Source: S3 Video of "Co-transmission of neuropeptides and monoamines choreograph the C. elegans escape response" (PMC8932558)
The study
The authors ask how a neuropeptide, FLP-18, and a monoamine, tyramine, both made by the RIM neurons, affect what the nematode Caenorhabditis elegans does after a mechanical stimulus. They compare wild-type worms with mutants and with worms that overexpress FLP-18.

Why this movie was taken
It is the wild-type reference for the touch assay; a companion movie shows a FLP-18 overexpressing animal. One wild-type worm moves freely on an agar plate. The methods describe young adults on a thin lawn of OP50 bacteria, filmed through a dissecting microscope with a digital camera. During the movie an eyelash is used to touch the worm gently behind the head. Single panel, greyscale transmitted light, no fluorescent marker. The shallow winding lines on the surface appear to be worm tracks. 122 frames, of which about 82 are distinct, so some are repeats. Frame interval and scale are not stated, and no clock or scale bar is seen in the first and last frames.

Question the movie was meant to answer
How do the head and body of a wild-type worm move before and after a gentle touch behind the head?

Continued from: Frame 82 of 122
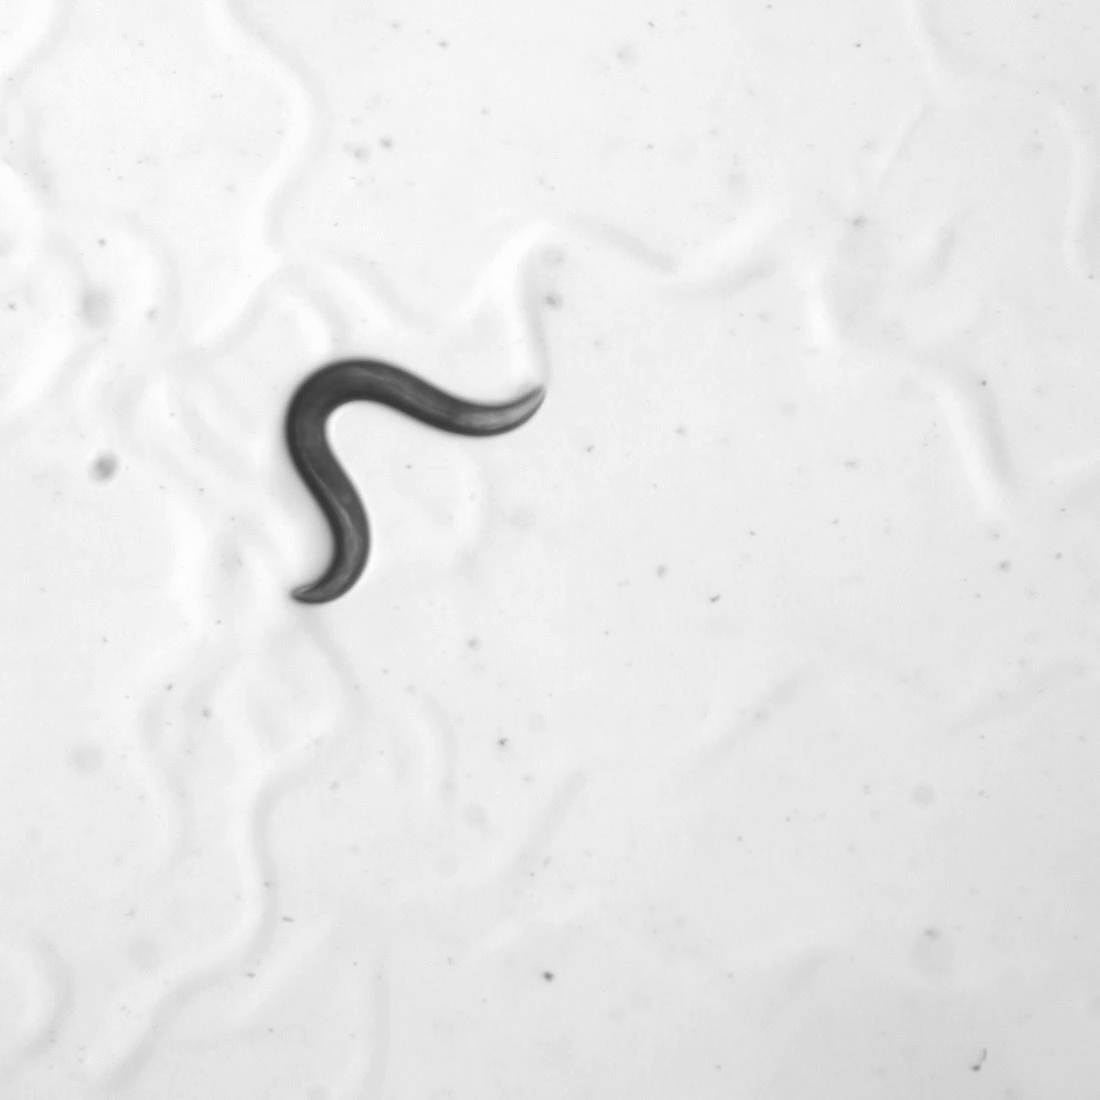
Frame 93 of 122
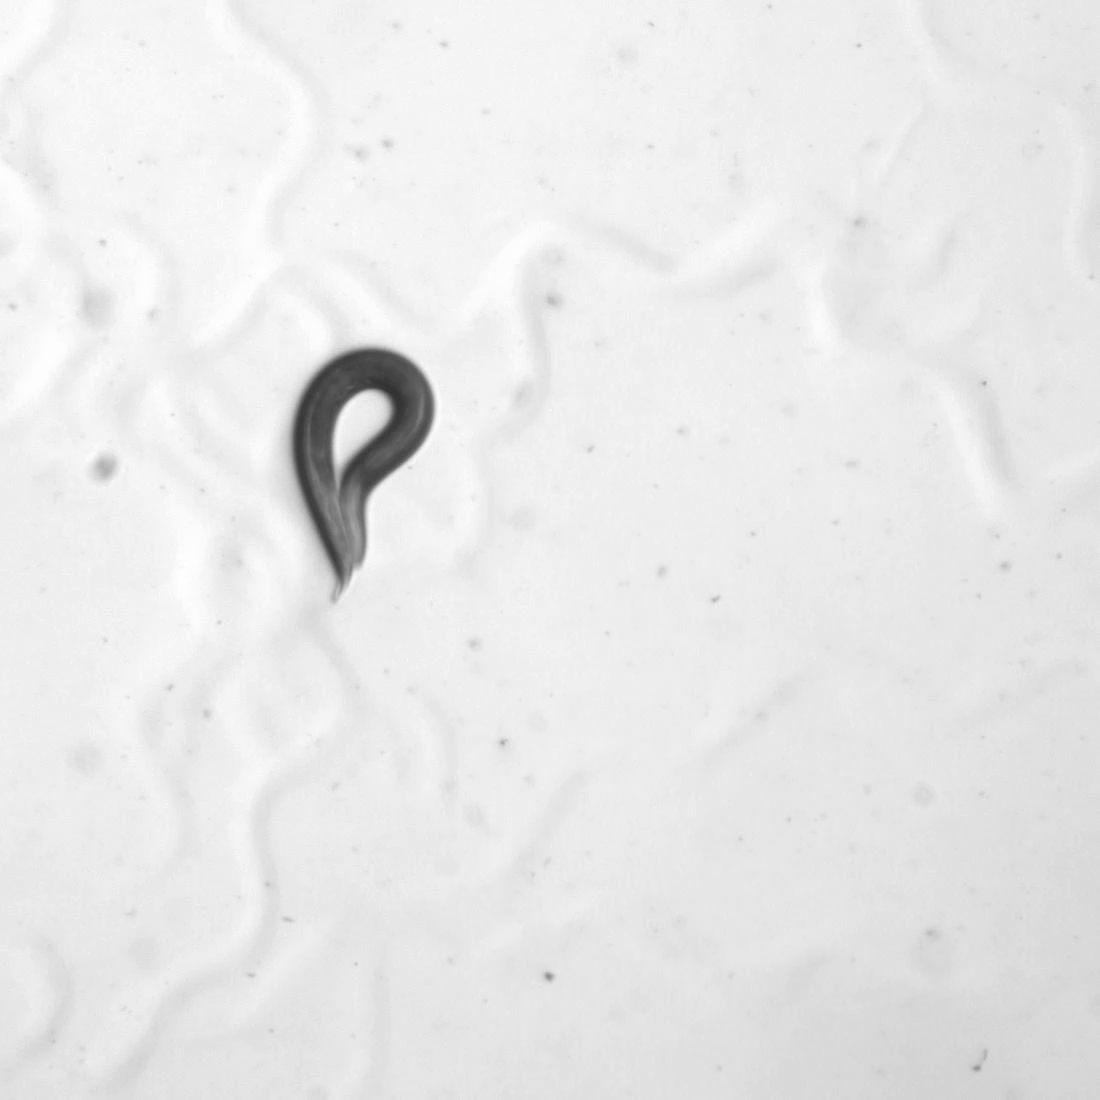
The worm has ended its reversal and is making an omega turn, which redirects it away from the touch. At first the tail keeps backing and the head withdraws along its old path. Then the head leaves that path and curls hard toward the inside of the front bend, while the tail slows, stalls and starts to be drawn forward. The nose meets the midbody, then slides along the body until the head lies beside the tail, closing the loop.

This deep curl is no passive following of the groove: muscles on one side of the head and neck must be contracting strongly, so the neck is no longer merely relaxed. Forward drive through AVB and B-type motor neurons has probably resumed. From other work, such turns are usually ventral, with SMD and RIV neurons bending the head, and tyramine deepens them by inhibiting GABAergic VD neurons through SER-2, so ventral muscle relaxes less. The ventral side cannot be identified here, and FLP-18's role remains unseen.

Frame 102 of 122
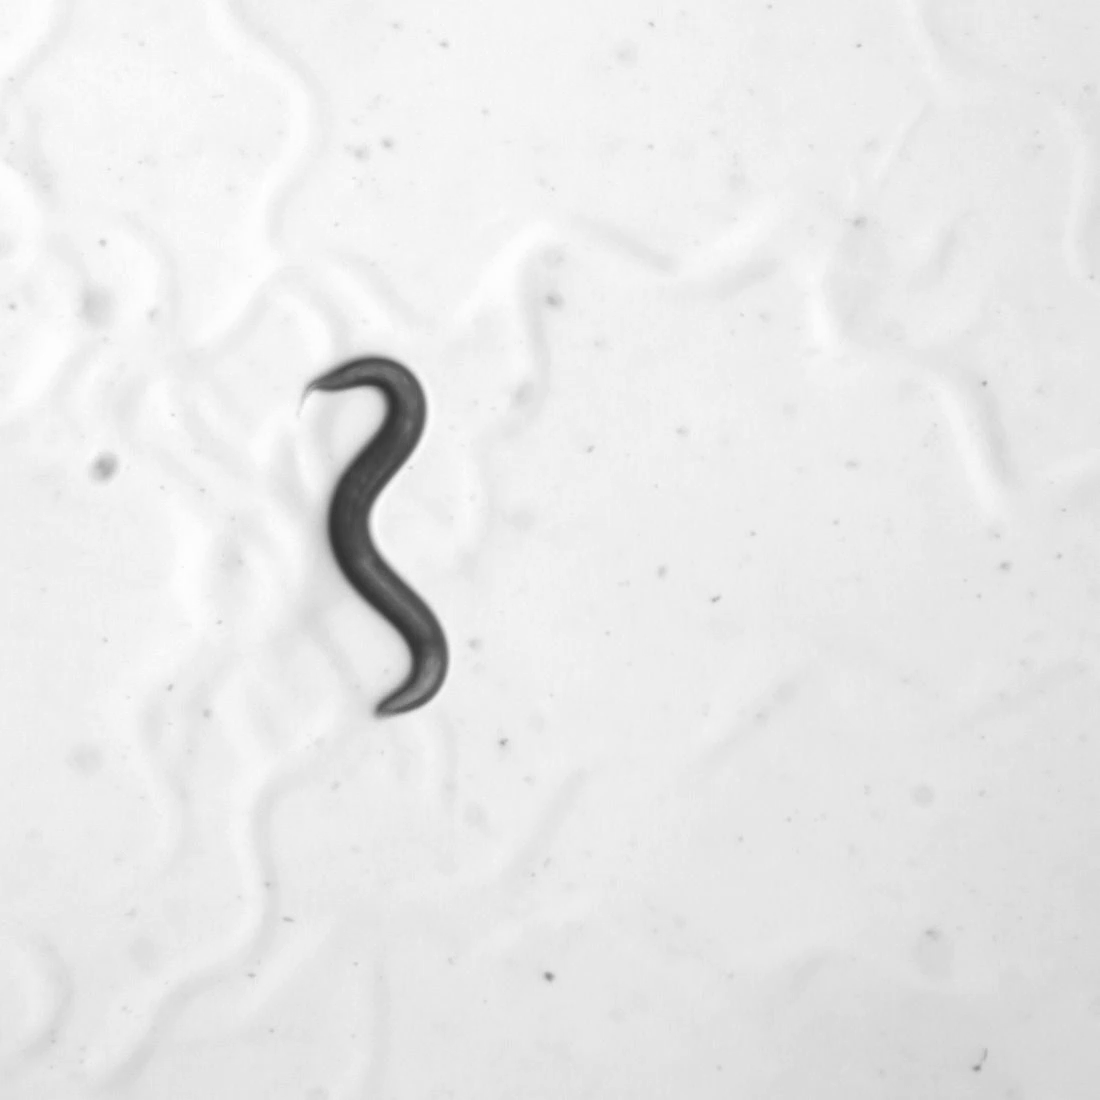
The worm has come out of the omega turn and is crawling forward on a new heading, roughly at right angles to its course before the touch. The head slides past the tail and on beyond it, so the escape now carries the worm away along a different path. From other work, omega turns can send worms back opposite to their original course [PMC3614513]; this one redirects the animal less far. The deep bend stays almost fixed on the agar while the body is drawn through it and the tail trails behind, opening the loop. That bend has therefore passed tailward along the body, as expected if AVB and B-type motor neurons now dominate, which strengthens the earlier inference of forward drive.

The head first bends to the side opposite the omega curl, straightens, then bends back, and the first of these bends is passed on to midbody. Opposing neck muscles are alternating again, so head movement has returned along with forward crawling. This fits a fading tyramine brake through LGC-55, though neither RIM activity nor tyramine decline is measured.

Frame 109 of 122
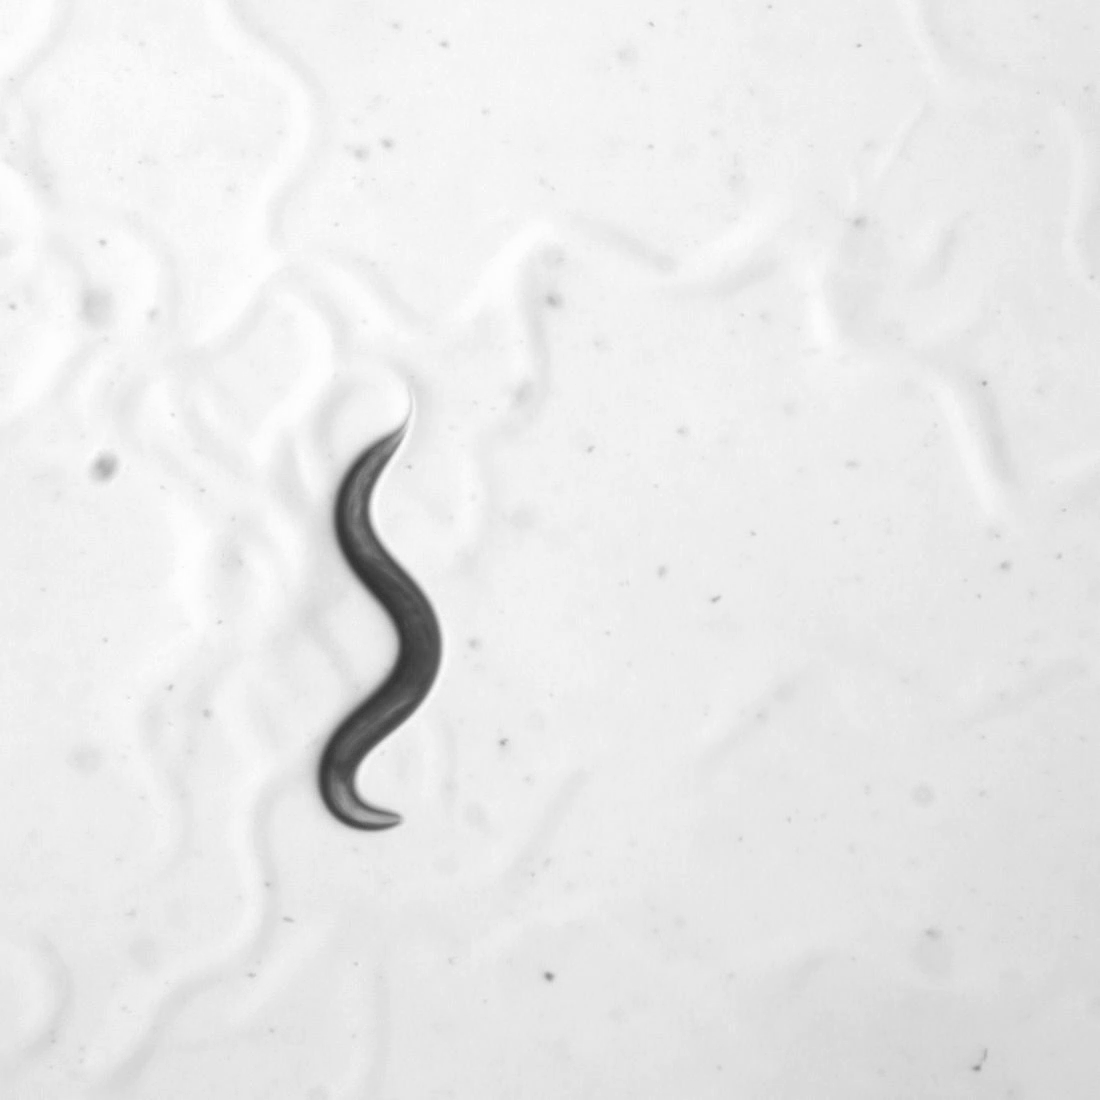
The worm is now back in sustained forward crawling, and the last of the omega bend is leaving its body. The tail is drawn around that deep bend and out of it, while the two bends ahead stay almost fixed on the agar as the body slides through them. What remains is a shallower, regular wave, so the strong one-sided contraction of the turn has given way to balanced alternation, probably paced by AVB and B-type motor neurons.

The nose opens, curls back and opens again while the front bend is still forming, then swings fully to the other side and begins the next bend. These quick reversals, superimposed on the slower body wave, resemble the small swings before the touch and contrast with the path-following head during backing. They strengthen the case that head oscillation has recovered. RMD and SMD probably drive them, with little tyramine inhibition left in the neck, although that decline is inferred. FLP-18's role is still not shown.

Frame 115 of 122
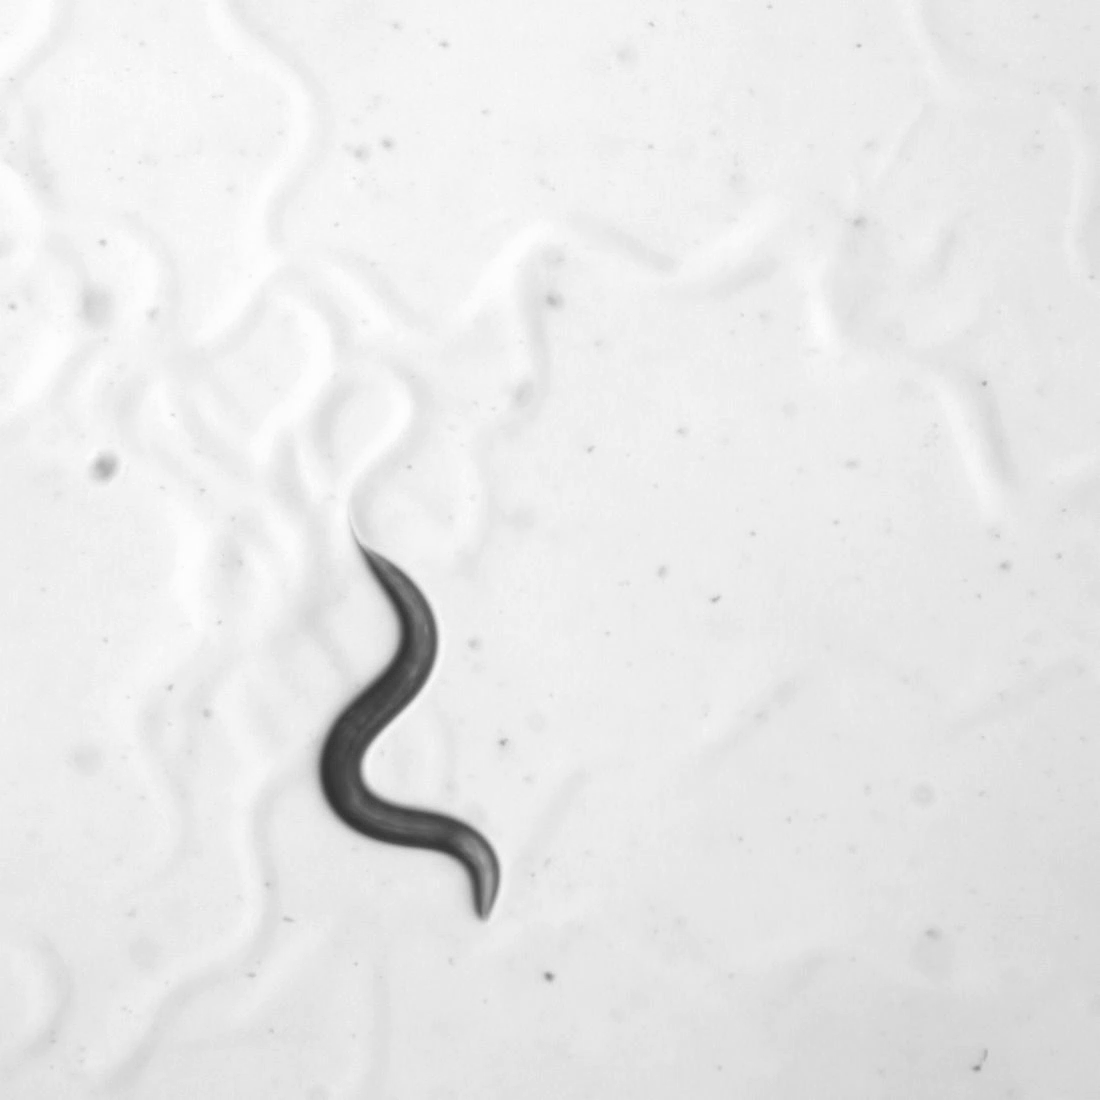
The worm keeps crawling forward, and its head is again writing the wave that the body follows. The bend that was forming behind the head now lies at midbody, and the one ahead of it has passed into the rear. Both stay almost fixed on the agar as the tail slips along its groove, leaving the loop of the omega turn empty behind it. This steady head-to-tail wave fits AVB and B-type motor neurons holding the forward state, with no sign of renewed backing.

The nose opens, curls back briefly, then straightens and swings progressively to the opposite side, starting a new bend. A quick flick is thus superimposed on a slower swing, the second such pattern since the turn, which makes recovered head oscillation more secure than one episode could. Opposing neck muscles are evidently alternating, probably through RMD and SMD with little tyramine acting on LGC-55. The midbody bend is deeper than the one behind it, so the worm may still be adjusting its heading.

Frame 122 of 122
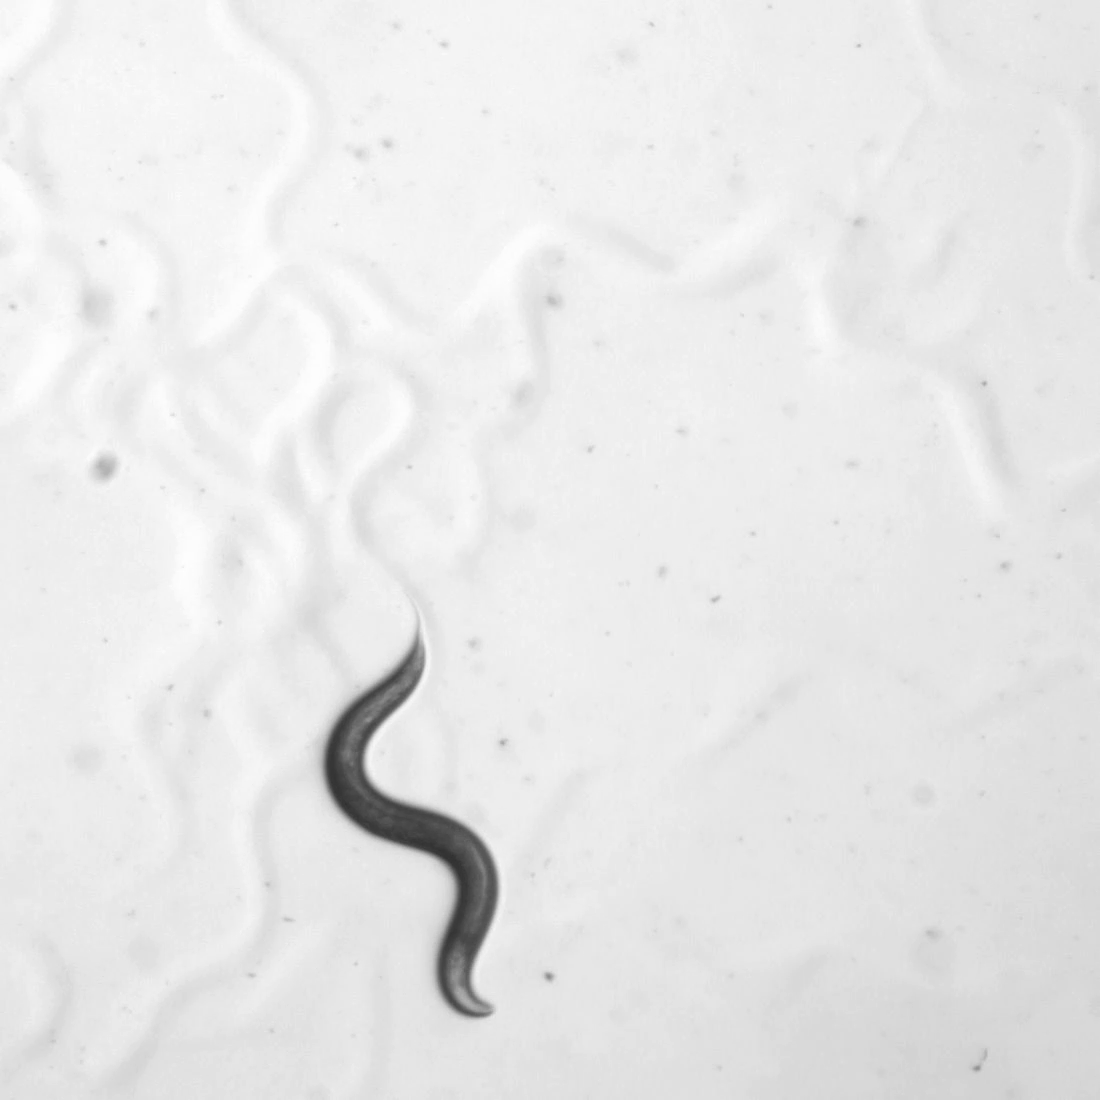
The worm carries its forward wave on, then slows and finally halts while its head keeps bending. At first the tail slides along its groove through almost fixed bends, and the head completes its swing to one side. That head bend passes into the front of the body and stays there as the nose straightens and curls sharply to the other side. As this curl develops, the body's advance falls from nearly 5% of its length per frame to about 3%, and only in the last step does it stop while the nose is still curling. Head and neck muscles can therefore move partly independently of the body wave, probably through RMD and SMD.

This slowing with a curling nose resembles the start of the hesitation before the touch, but here no hair is near. It is thus probably part of ordinary crawling or exploration, although the movie ends too soon to show whether a real pause follows. The tail does not retreat, so this is not a new reversal.

The movie therefore ends with free head swings restored, consistent with little tyramine action on LGC-55. It completes the wild-type sequence of touch, quiet-headed backing, omega turn and renewed forward crawling; FLP-18's contribution needs the comparison animals.

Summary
The worm crawls by passing alternating muscle bends along its body, and a touch switches the direction of that wave. From other work, AVB and B-type motor neurons drive forward crawling, AVA and A-type motor neurons drive backing, and RIM tyramine quiets the neck through LGC-55. No neural activity was recorded here.

The worm crawled forward with a swinging head to about frame 48, then slowed sharply, and its body stayed nearly stalled through 51–57 while the head kept curling until 55. The eyelash very probably touched it around frame 57, and the head straightened. Backing was probable at 58, self-driven by 59 and sustained to about 85, with three new bends launched from the tail and the head following the body's path from about 62 to 83. By frame 93 the head had curled back beside the tail in an omega turn. By 102 the worm was crawling forward roughly at right angles to its original course, and head swings continued to 122. Frame numbers cannot be converted to seconds.

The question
This movie answers the question clearly for the behaviour of this one worm. Before touch, the body carried a forward wave and then hesitated, while the head bent repeatedly (frames 41–55). After the touch (about 57), the head made one quick straightening sweep (59–60); then the body backed up and the nose withdrew along its path, mostly within about a tenth of a body width between 64 and 80. An omega turn (begun by 86, closed by 93) and renewed forward crawling with head swings (by 102–122) followed. In the companion movie of a FLP-18 overexpressing worm, the nose repeatedly strayed from its path while backing, by about half a body width or more, so path-following is not automatic on agar.

The exact moment of contact is uncertain, and hair drag confounds the first head straightening and backing (57–60). The movie only partly supports a tyramine mechanism, since path-following could include passive guidance by the groove. One worm of each kind cannot show how FLP-18 acts.

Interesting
1. The worm slowed from frame 49 and stalled by 51, before visible contact. It could have sensed vibration or very light contact. It slowed in a similar way at 119–122 without the hair, which suggests spontaneous hesitation, but that halt lasts only one frame step before the movie ends. Confidence that the first stall was a response is low. Mock approaches without contact, in wild-type and *mec-4* worms, would test this.

2. The tail left its forward groove during backing and made deep new bends (64–82). The rear half was bent about a quarter to a third more strongly than in forward crawling before or after. The reversal circuit therefore probably generates its own wave; from other work, A-type motor neurons are intrinsic oscillators for backing [PMC5780044]. I am confident about the path, less so about amplitude in one animal. Curvature tracking of many worms, with A-type motor neurons silenced, would test this.

3. The quiet head became strongly curled as backing ended (84–86), before ordinary swings were clear (102–115). Release of neck inhibition and recruitment of turning neurons may be separate steps. Confidence is moderate for the sequence, low for the mechanism. Imaging RIM, SMD and RIV calcium, and repeating the assay in *lgc-55* mutants, would test this.

